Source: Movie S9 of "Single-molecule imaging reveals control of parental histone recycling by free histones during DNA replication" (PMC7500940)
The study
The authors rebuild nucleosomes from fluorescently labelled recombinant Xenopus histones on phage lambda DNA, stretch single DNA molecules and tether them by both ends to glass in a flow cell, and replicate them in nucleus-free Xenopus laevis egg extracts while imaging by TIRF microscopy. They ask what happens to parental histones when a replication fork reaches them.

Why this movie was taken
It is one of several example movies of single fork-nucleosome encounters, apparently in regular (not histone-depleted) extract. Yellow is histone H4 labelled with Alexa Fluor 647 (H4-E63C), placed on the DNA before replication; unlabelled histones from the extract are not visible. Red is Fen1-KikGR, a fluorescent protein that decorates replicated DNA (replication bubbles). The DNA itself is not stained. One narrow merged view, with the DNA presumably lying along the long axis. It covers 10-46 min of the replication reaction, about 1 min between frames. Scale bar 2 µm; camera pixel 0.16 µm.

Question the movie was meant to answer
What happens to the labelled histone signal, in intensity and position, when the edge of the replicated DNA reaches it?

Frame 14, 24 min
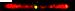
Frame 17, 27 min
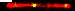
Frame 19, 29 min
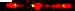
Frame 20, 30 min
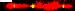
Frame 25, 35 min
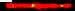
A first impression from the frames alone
H4 foci lie at borders between steady Fen1-rich ends and a fluctuating interior. Seen: at 24, 29, 31-32 and 38-39 min Fen1 thins in the interior, but the end segments outside the inherited and outermost H4 stay bright and wide. The change in Fen1 level falls close to an H4 focus, most clearly at 29, 31, 32 and 38 min, and from about 30 to 36 min a narrow Fen1-poor notch surrounds the outermost H4. Inference: retained nucleosomes might limit sliding of PCNA-bound Fen1, locally speed Okazaki fragment maturation, or hold the sisters together so that slack collects on one side. Alternatively the ends may simply lie nearer the tethers and the glass, and two foci could match by chance. This spatial pattern is not explained by a whole-field lapse in Fen1 imaging.

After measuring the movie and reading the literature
Steady replicated DNA ends do not need histones
The two ends of this replicated DNA molecule glow more steadily than its middle, but in the six movies examined four of seven such steady ends had no labelled histone at their inner border, so anchoring and slack are a likelier, though untested, cause than histones acting as barriers.

The tests that would settle the cause could not be run: the DNA is unstained, the anchors are invisible, the channels come merged and scaled, and only one molecule here is fully replicated from two merging bubbles. What follows is a count of patterns, with causes inferred.

In this molecule both ends carry a steadier Fen1 signal than the middle. Compared with interior windows of the same width, both ends vary about half as much or less, in yellow-subtracted and in raw red. The left end is also brighter; the right hardly is. So the first half of the observation holds.

The second half, that histone H4 marks the borders, does not hold as a rule. At 32 and 38 min the steps lie near the outer H4 foci, but at 24 min the right step is over a micrometre away, and border and focus do not convincingly move together. Random placement of H4 matched as well in raw red and over all frames. Only the six frames chosen by the first reader, with yellow subtracted, gave p=0.03. On the left, shifting H4 away did worsen the match, which I count for the claim.

The broader count is more telling. In six movies, 7 of 12 tract ends are stationary, and all 7 are steadier than the interior, one of them only after yellow subtraction. H4 lies within three pixels of the inner border at 3 of the 7; at the other 4 it is 8 to 39 pixels away. The first reader said that steady ends without H4 would refute the idea. Dark nucleosomes could still sit there, since the paper estimates about 70 per molecule, but then labelled foci are no evidence either way.

Anchoring is the likelier cause. The tract edges stop about 10.4 micrometres apart, close to the length expected for anchored lambda DNA at 70% stretch. Three of five moving ends are not steadier; two are, one clearly (S10 right), so the rule is imperfect. Interior H4 also stays visible at 29 min while nearby Fen1 vanishes, so loss of height focus cannot be everything.

Collapse of one sister DNA may contribute. The same laboratory reports this when forks reach ends lacking biotin (PMC7615807). Here a central blob appears as forks meet and Fen1 shifts from left interior to centre, with total signal nearly unchanged for that one interval only.

The paper's Fig. 3B contains the pattern without comment, and figs S4-S7 do not analyse it. A histone barrier to Fen1 is not supported.

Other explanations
(1) One sister DNA lacking biotin detaches and collapses when forks reach the ends (about 35% as a contributor; compatible with the above). Seen in 1 molecule: interior thinning from 24 min as the left edge halts; central blob at 28-29 min as the right edge reaches its limit and the central gap closes; from 28 to 29 min total R-G changes 6629 to 6086 while left interior goes 1822 to 657 and centre 686 to 1439. Klenow fill-in labels 3' ends (plus established knowledge). Against: the ends should thin and do not; the interior refills at 30 and 34-36 min; total then rises to 9776 at 30 min, so conservation holds for one interval only. Untested.
(2) Nucleosomes limit PCNA/Fen1 sliding or speed Okazaki maturation (about 4%). For: 3 of 7 borders near H4, one notch, left shift scan. Against: 4 of 7 without labelled H4, no co-movement. Caveat: about 70 nucleosomes, mostly dark, are estimated per molecule, so the movies cannot exclude unlabelled ones; this also means labelled foci cannot prove the model.
(3) H4 or the termination site holds sisters together and slack gathers beside it (about 6%). For: central blob beside central H4, 1 of 1 molecule. Against: fork convergence at the same place explains it equally well; untested.
(4) Denoising, rolling ball, drift alignment, clipping and yellow overlay: very likely sharpen steps; do not make the end-interior contrast, which persists in raw red.

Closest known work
Nearest opened paper: PMC7615807 (opened), same lab and Fen1-mKikGR assay. Same: sister DNA without biotin collapses after the fork reaches the 5' end; Fen1-mKikGR retains PCNA. Differs: follows cohesin, not H4 or Fen1 borders. Left as new after it: only the unproved H4-Fen1 border match in one molecule.
PMC7500940 (opened): the same molecule and kymogram, pattern uncommented.
PMC8056035 (opened in passages): review; Fen1-mKikGR is retained on nascent DNA; nothing in the passages on end-interior contrast.
Seen only as search abstracts, leads not tests: PMC8496332 (nucleosomes limit nick translation by Pol delta in yeast), PMC4534484 (PCNA unloading needs Okazaki ligation), PMC4742970 (Msh2-Msh6 sliding blocked by roadblocks).

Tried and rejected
Border tracking by slope and sigmoid: no convincing co-movement; sigmoid fits hit bounds in flat frames, so a weak link could be missed. Relocation test: p=0.03 only in chosen frames with yellow subtracted, which itself carves dips at foci. Whole-field lapse rejected: ends keep signal. My first count of 2 of 5 other movies with steady ends is replaced by 3 of 5 from the matched-width test. That test excludes H4 peaks inside scale-bar columns: in S11 the bar covers x=1-12, and an H4 focus near x=8 (kymograph) lies about 8 px outside the left border; raw values there are contaminated, R-G is usable. Could not run: DNA stain, raw channels, H4-free templates, Fen1 exchange, many fully replicated molecules.

